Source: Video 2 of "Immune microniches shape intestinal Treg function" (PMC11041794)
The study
The authors transfer naive T cells that all carry one T cell receptor (TCR), specific for the gut bacterium Helicobacter hepaticus, into mice colonized with that bacterium. They then examine these cells in different compartments of the gut by live imaging, flow cytometry and sequencing.

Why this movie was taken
It is part of the live imaging of TCR signalling in the lamina propria of the caecum, away from lymphoid aggregates. The mouse is anaesthetized, and the exposed caecum is held under a suction window and imaged by two-photon microscopy. Transferred T cells carry DsRed (red, cytoplasm) and Nur77-GFP (green, nucleus), a reporter switched on by TCR stimulation. The host is Foxp3-GFP, so its own regulatory T cells are green without red. Autofluorescence was subtracted for image analysis; videos were drift-corrected and smoothed. A title card precedes a single two-colour panel. Frame interval, total duration and scale are not given.

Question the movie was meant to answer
How do transferred T cells carrying the TCR-signalling reporter behave over time in the lamina propria, in position and in shape?

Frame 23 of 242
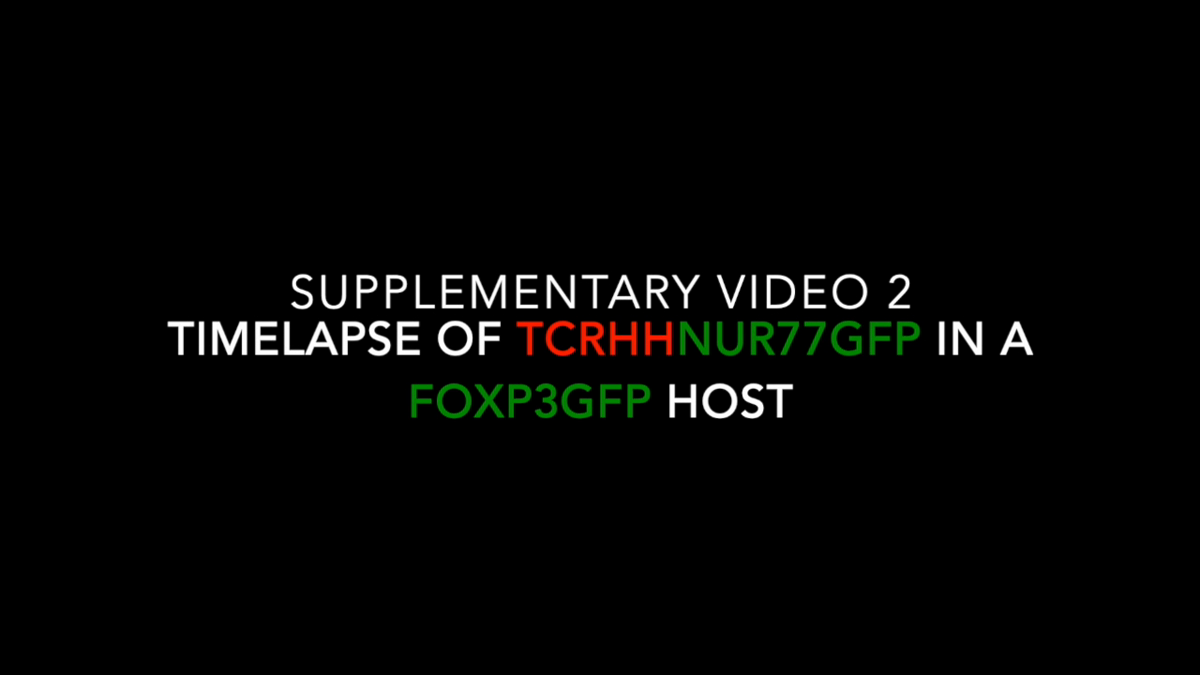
The system is a population of CD4 T cells, all carrying one TCR for Helicobacter hepaticus, living in the caecal lamina propria, the connective tissue beneath the epithelium. In the gut generally, MHC class II-bearing phagocytes in this tissue can present peptides from luminal bacteria. A T cell crawls by pushing out a leading edge and trailing a uropod; when its TCR finds strong cognate peptide–MHC, calcium signalling often makes it slow, round up and hold its partner, although signalling can also occur during brief, moving contacts. TCR signalling switches on Nur77, so bright nuclear Nur77-GFP points to stimulation. Because GFP takes time to be made and outlasts the signal, it records history rather than the instant of contact; in other mice, peripheral T cells also keep some background Nur77-GFP (PMC7653457), so weak signal is ambiguous. Cytoplasmic DsRed identifies the transferred cells and outlines their shape, while host regulatory T cells carry Foxp3-GFP without DsRed. Antigen-presenting cells are not labelled, so any partner must be inferred.

The movie will test whether DsRed cells with nuclear GFP stay put or migrate, and whether they stay round or elongate. The frame is still the title card, naming TCRHH Nur77-GFP cells in a Foxp3-GFP host; no tissue is visible, so the cells' signalling, position and shape are not yet known.

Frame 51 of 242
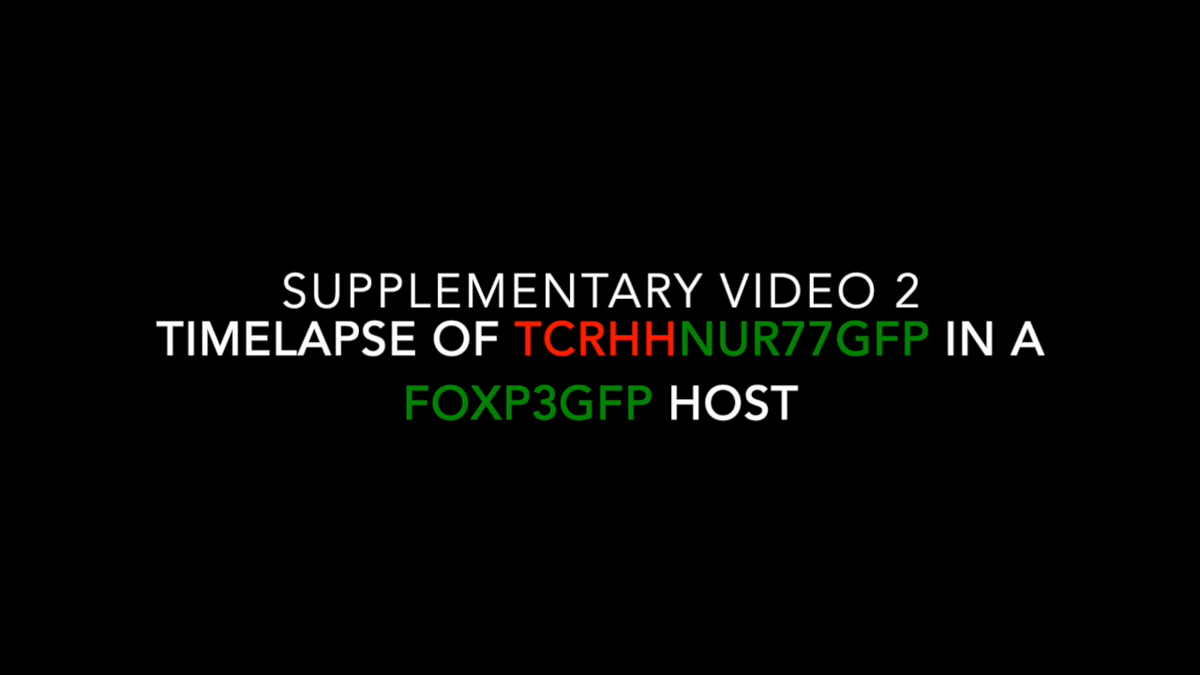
The T cells are still out of view: the title card continues through this interval, so it adds no evidence about their signalling, migration or shape, and no biological time can be read from it.

One point will matter once tissue appears. Because both Nur77 and Foxp3 are reported by GFP, GFP alone cannot identify a TCR-stimulated transferred cell; it has to sit inside a DsRed-positive cell body. Even then, a transferred cell without detectable GFP could still be touching antigen, either too recently for the reporter to have accumulated or too weakly to switch it on. A host regulatory T cell pressed against a DsRed cell could also mimic a double-positive cell, so the two signals should travel together over successive frames before they are assigned to one cell.

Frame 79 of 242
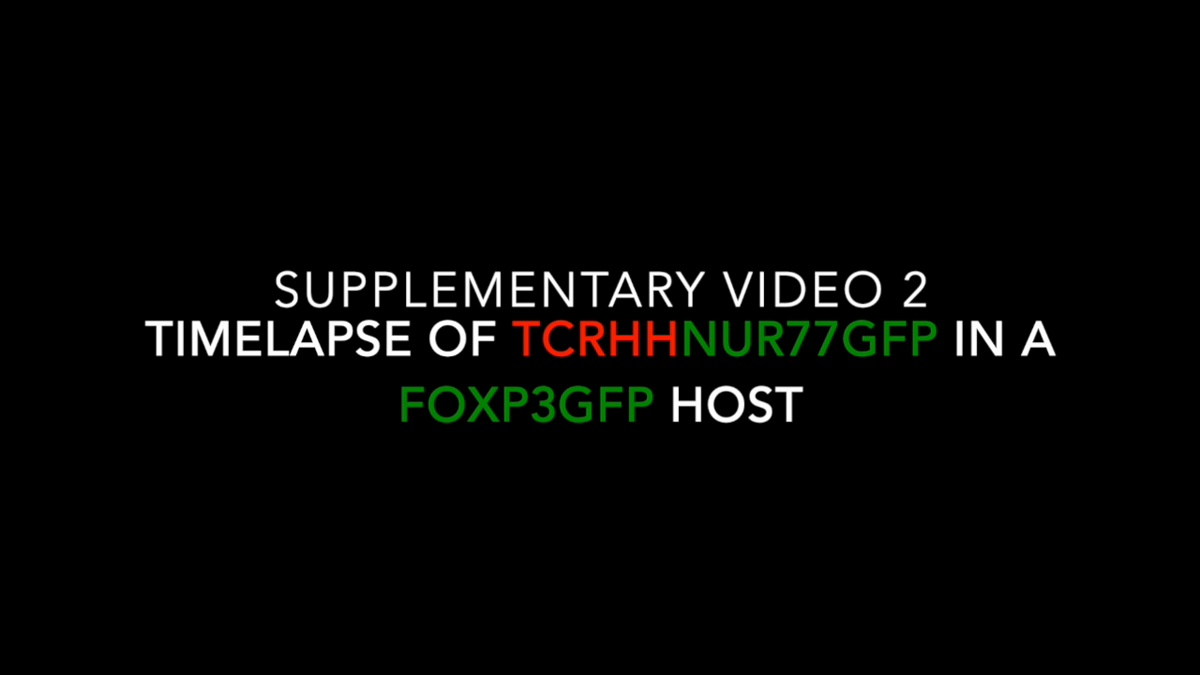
The T cells still cannot be seen: the title card runs through this whole interval, so their signalling, migration and shape remain untested, and no biological time has passed on screen.

When tissue appears, position and shape need to be read separately. A T cell held at an antigen-presenting cell can keep its place while its actin cortex continues to push out and retract protrusions, so staying put need not mean being inactive. A cell with no bound partner can also pause, for instance where matrix or neighbouring cells confine it. Arrest alone would therefore not show antigen recognition; arrest in a DsRed cell with nuclear Nur77-GFP would fit it better, though the reporter could still reflect an earlier encounter.

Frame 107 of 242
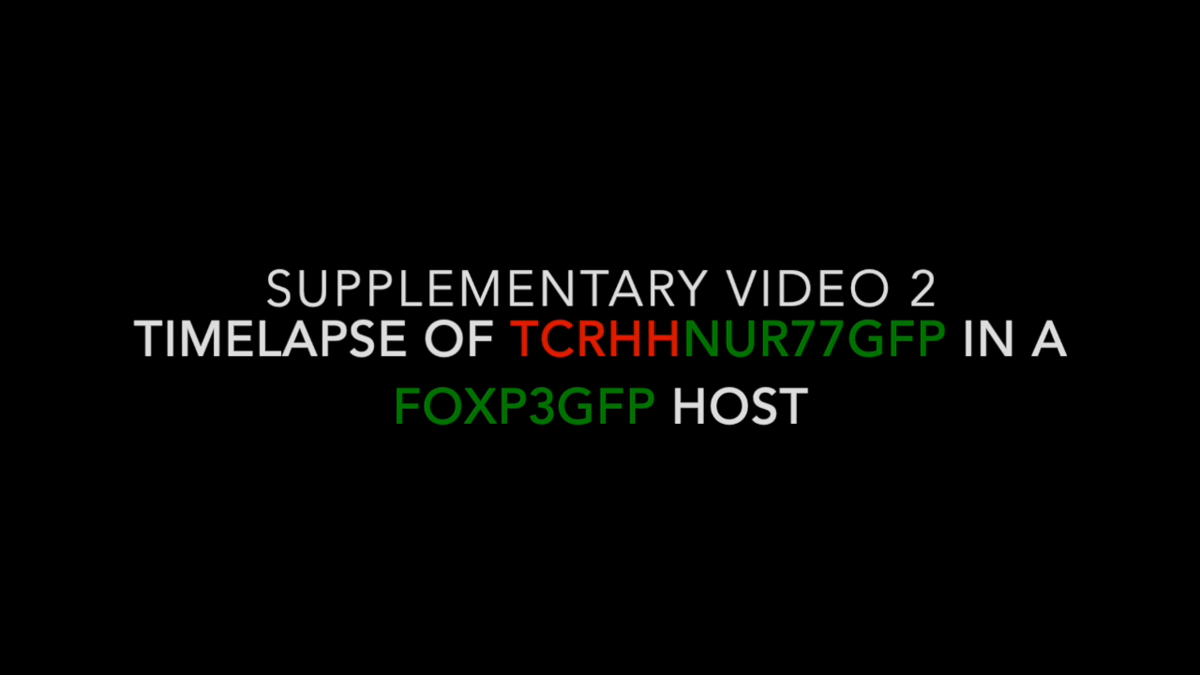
The T cells remain out of view: the title card is only starting to fade at the end of this interval, so nothing can yet be said about their signalling, migration or shape.

One further limit concerns cell fate. In other work, naive Helicobacter-specific T cells transferred into healthy colonized mice often become peripherally induced regulatory T cells, whereas in colitis-prone mice they can become inflammatory effectors. Both kinds of cell can be stimulated through the same TCR, and as described here the transferred cells' GFP reports Nur77, not Foxp3. Nuclear GFP in a DsRed cell will therefore indicate recent stimulation without showing which fate that cell has taken. The host's own regulatory T cells, with GFP alone, could serve as a rough motility comparison in the same tissue: if they move while DsRed cells stay put, general tissue damage or poor perfusion becomes a less likely cause of the arrest.

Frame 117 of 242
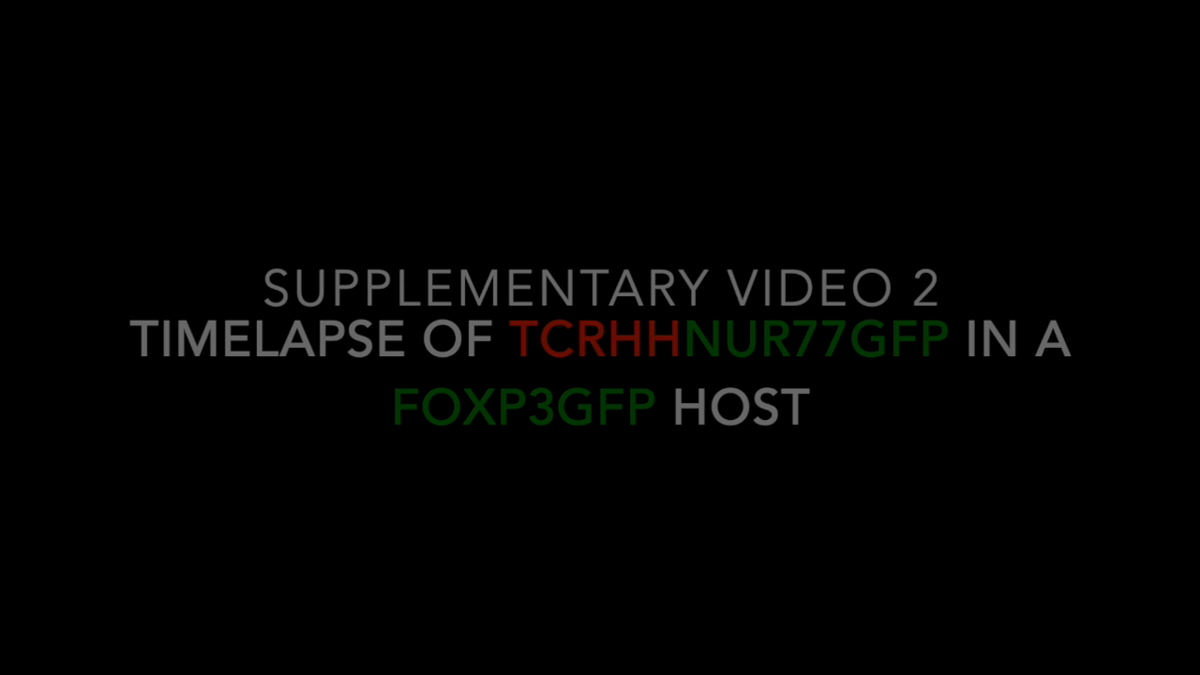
The T cells have still not appeared: the title card is fading out with no tissue behind it, so their signalling, migration and shape remain untested. The dimming belongs to the lettering and says nothing about GFP or DsRed levels in any cell.

Because neither the frame interval nor the scale is given, the cells will have to serve as their own yardstick. A T cell body is typically about 7 to 10 micrometres across, and in other tissues a freely crawling T cell can cover roughly its own diameter in a minute or so. A DsRed cell that shifts by less than one body width while its neighbours travel several would therefore be restrained relative to them, whatever the true speed. Drift correction could also hide or add slow movement shared by all cells, so displacement between neighbours will be more reliable than position in the field.

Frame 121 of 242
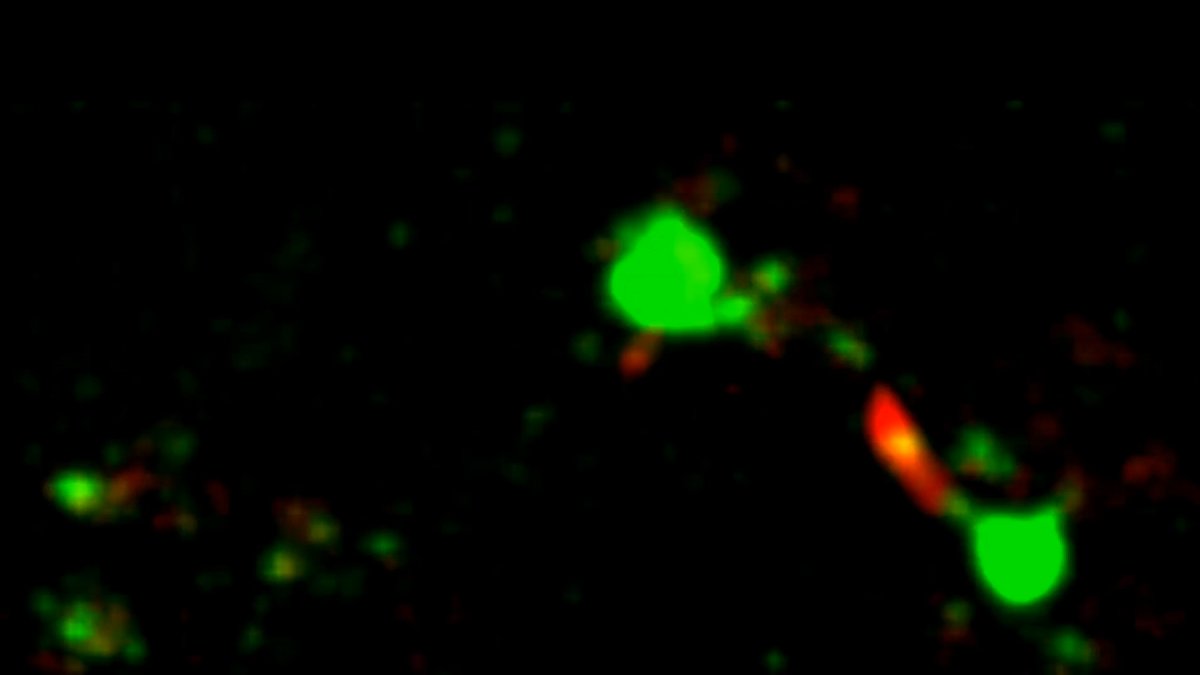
A transferred T cell has come into view in the lamina propria, and its TCR has probably been stimulated in the recent past: its DsRed-filled body encloses a compact GFP patch near mid-length, where Nur77-GFP in the nucleus would lie. How far this exceeds the background reporter level of an unstimulated cell cannot be judged from one cell. DsRed-only cytoplasm separates this patch from the neighbouring GFP-bright cell, so overlap with that neighbour is an unlikely source, though one frame cannot settle it.

The cell is about three times longer than wide, so it is not in the rounded form often seen in arrested T cells. It may be polarized for crawling, stretched along an antigen-presenting cell, or squeezed between tissue structures; no movement can be judged yet.

Two rounder cells, strongly GFP-positive with little or no DsRed, are probably host Foxp3-GFP regulatory T cells. One lies close to the transferred cell's tip, with faint GFP between them, but this does not establish contact. Smaller mixed-signal specks are probably residual autofluorescence, perhaps from phagocytes.

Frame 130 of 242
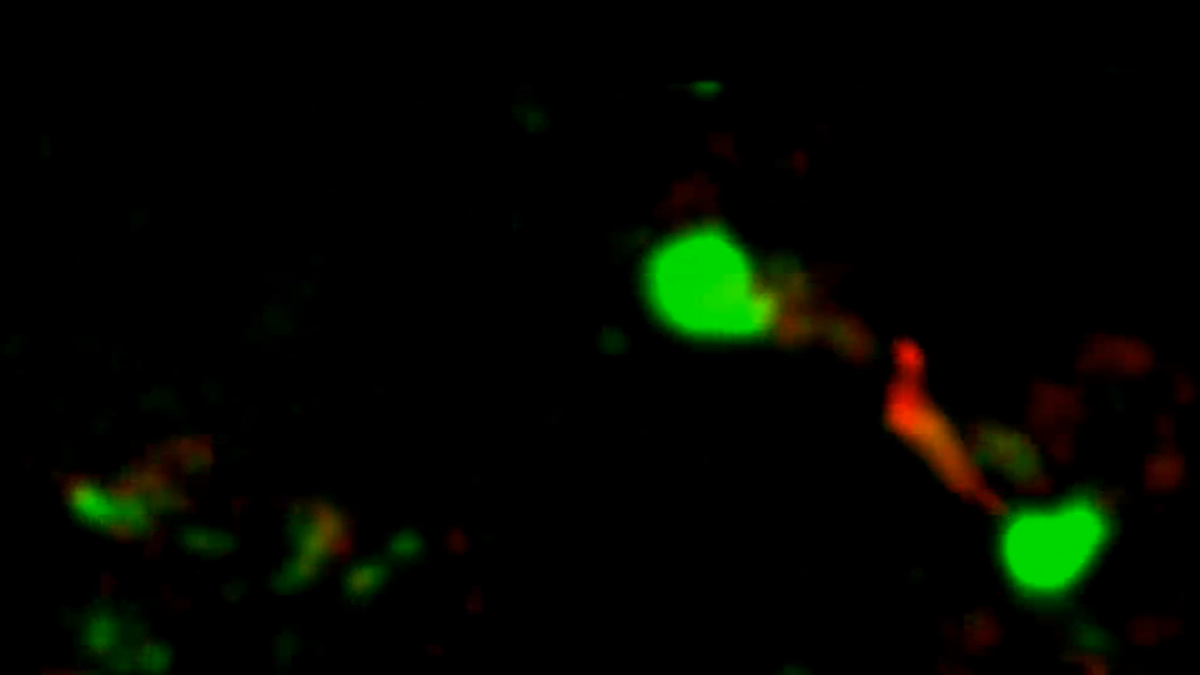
The transferred T cell holds its place between the two GFP-bright neighbours while its body is actively remodelled. The small displacement at the end of the interval is shared by all three cells, so it is probably residual tissue drift rather than crawling. The straight DsRed rod first thickens, then bends and lengthens by roughly 40%, with a narrow-necked knob at one end and a thin process reaching the edge of the nearer host cell. Extension at both ends without net travel suggests actin-driven probing or tethering, though squeezing through a tight space is possible.

Its GFP patch stays within the DsRed body throughout, strengthening the case for one Nur77-GFP-positive cell. The patch first enlarges along with the DsRed body, without becoming more intense, then becomes longer and loses about half its peak signal while total DsRed also falls. The shared rise and fall suggest that the nucleus stretches or that part of the cell changes depth, not that TCR signalling has changed. The nearer probable host Treg also changes outline, becoming lobed without leaving, so staying in place is not unique to the transferred cell.

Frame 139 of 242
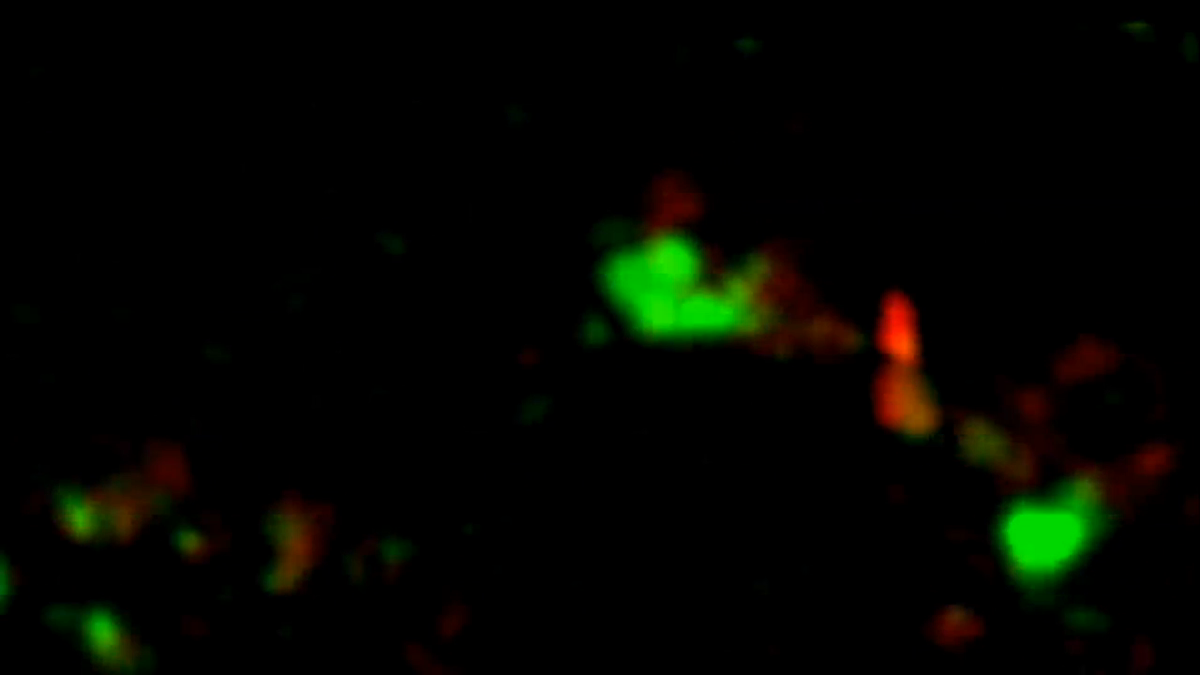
The transferred T cell now pulls in one end and swells at the other, without leaving its neighbourhood. Its thin process near the closer probable host Treg shortens, slowly at first and mostly in the second half of the interval. Meanwhile the DsRed-rich knob enlarges and extends away from that Treg, leaving two lobes joined by a narrow neck. Relative to both GFP-bright neighbours, the cell's middle shifts by only about half a host-cell width.

Actomyosin contraction at the shrinking end, driving cytoplasm through the neck, would explain this, although part of the process may have left the focal plane. Nur77-GFP stays mainly in the trailing lobe, so the nucleus has probably not crossed the neck. The retraction argues against a lasting hold on this Treg, but says nothing about an unlabelled antigen-presenting cell.

The other probable Treg changes from round to notched and lobed, also nearly in place, so local remodelling is shared by host cells.

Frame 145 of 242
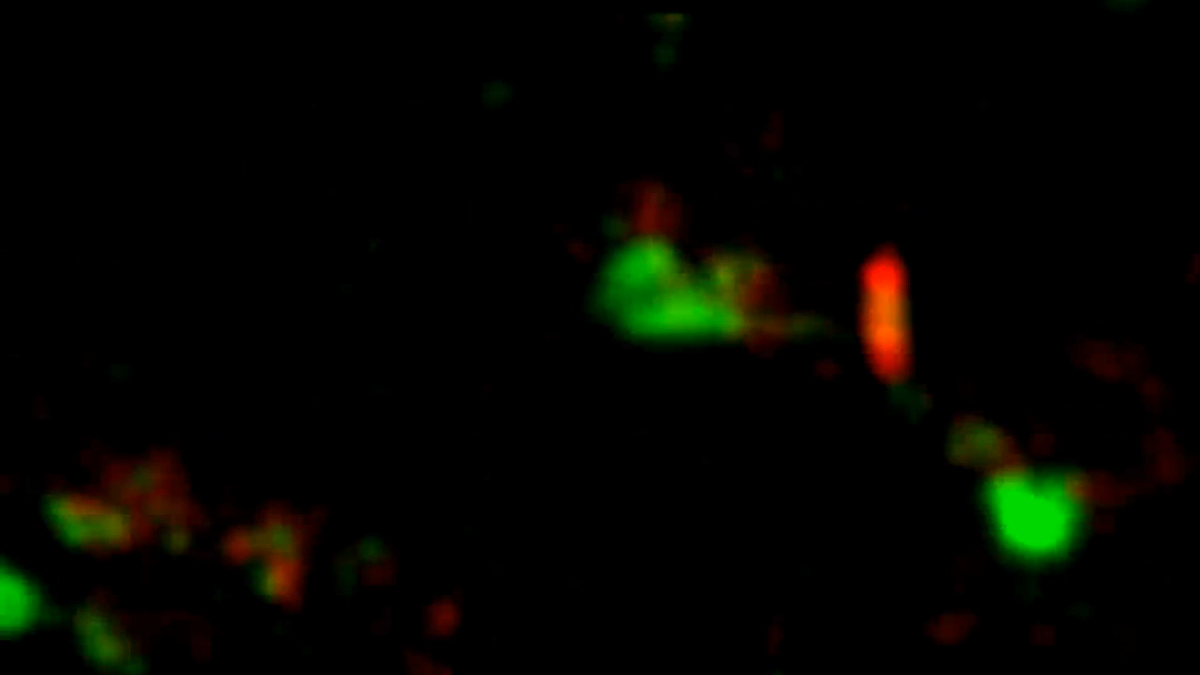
The transferred T cell now makes a short forward step, away from the closer probable host Treg. Its DsRed-rich knob advances first, mainly early in the interval. The rear then catches up, and the two lobes merge into a smooth rod slightly shorter than before. Relative to the two probable Tregs, the cell shifts by roughly a third to half of a host-cell width, so it is displaced rather than strictly fixed.

The Nur77-GFP patch moves from the trailing lobe to mid-body, straddling the neck's former site before passing it. The nucleus has therefore probably followed the cytoplasm forward, which strengthens the idea of squeezing through a tight space with actomyosin contraction at the rear. A tilt through the focal plane could add to the apparent change. Retained GFP shows that a recently stimulated cell can remain elongated and shift position, without showing current antigen contact.

Both probable Tregs stay nearby, but the larger one loses over a quarter of its displayed GFP while the smaller stays bright, so it is probably moving out of focus rather than losing Foxp3. Another GFP-bright cell enters at the edge, so some host cells may be moving too.

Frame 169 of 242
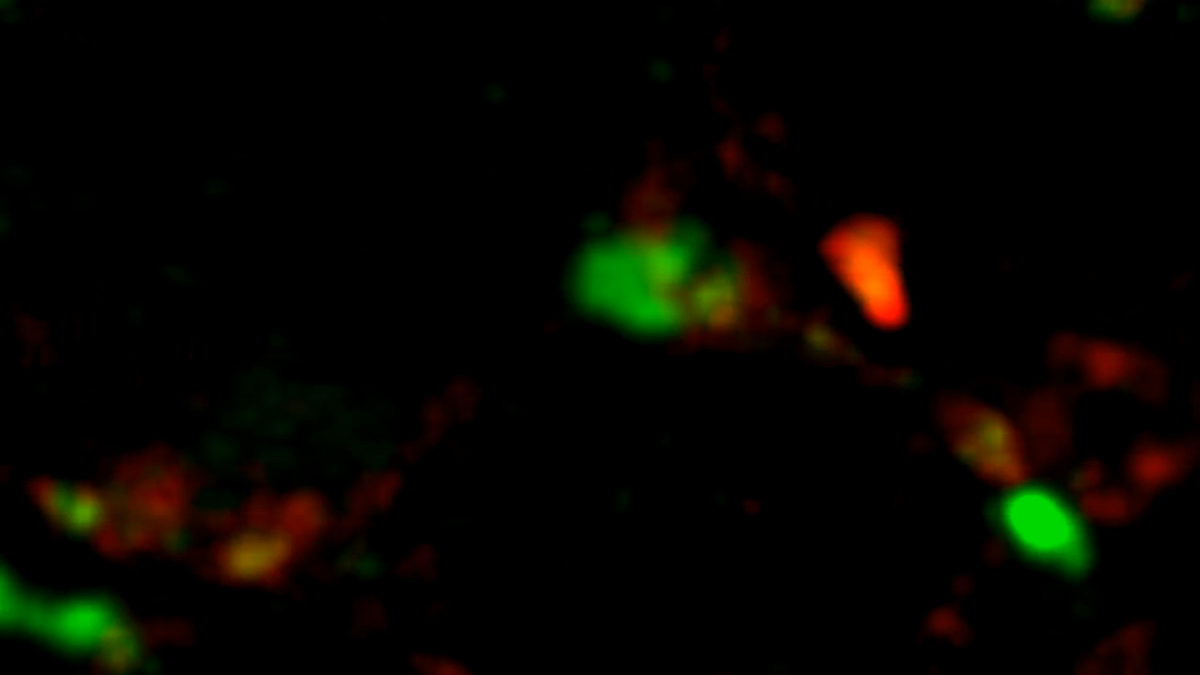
The transferred T cell pauses, then sets off again with a new broad front. The end facing the Treg it has been leaving retracts first, cutting the rod's length by roughly a third. Through mid-interval the short, slightly bent cell barely moves, drifting only about a quarter of the larger Treg's width. Late on, its opposite end widens and advances, leaving a wedge with a tapered rear, about half a host-cell width farther from the Treg it is leaving. Rear contraction followed by actin-driven protrusion would explain this order.

Depth probably contributes as well. Total DsRed and GFP in the cell fall by about 40% at its shortest and then recover together, and the larger Treg, now a lobed body without its notch, also dims to less than half its displayed GFP before partly recovering. The smaller Treg contracts to an oval but stays bright, so bleaching is unlikely. Faint DsRed-channel material reaches the T cell's rear briefly during the pause; it could be a phagocyte process, but contact cannot be established.

Nur77-GFP still overlaps the DsRed body, but no separate nuclear patch is clear, which fits persistent reporter in a more compact cell, not necessarily new signalling. The GFP-bright cell at the edge extends inward by about a body width, arguing against tissue-wide arrest.

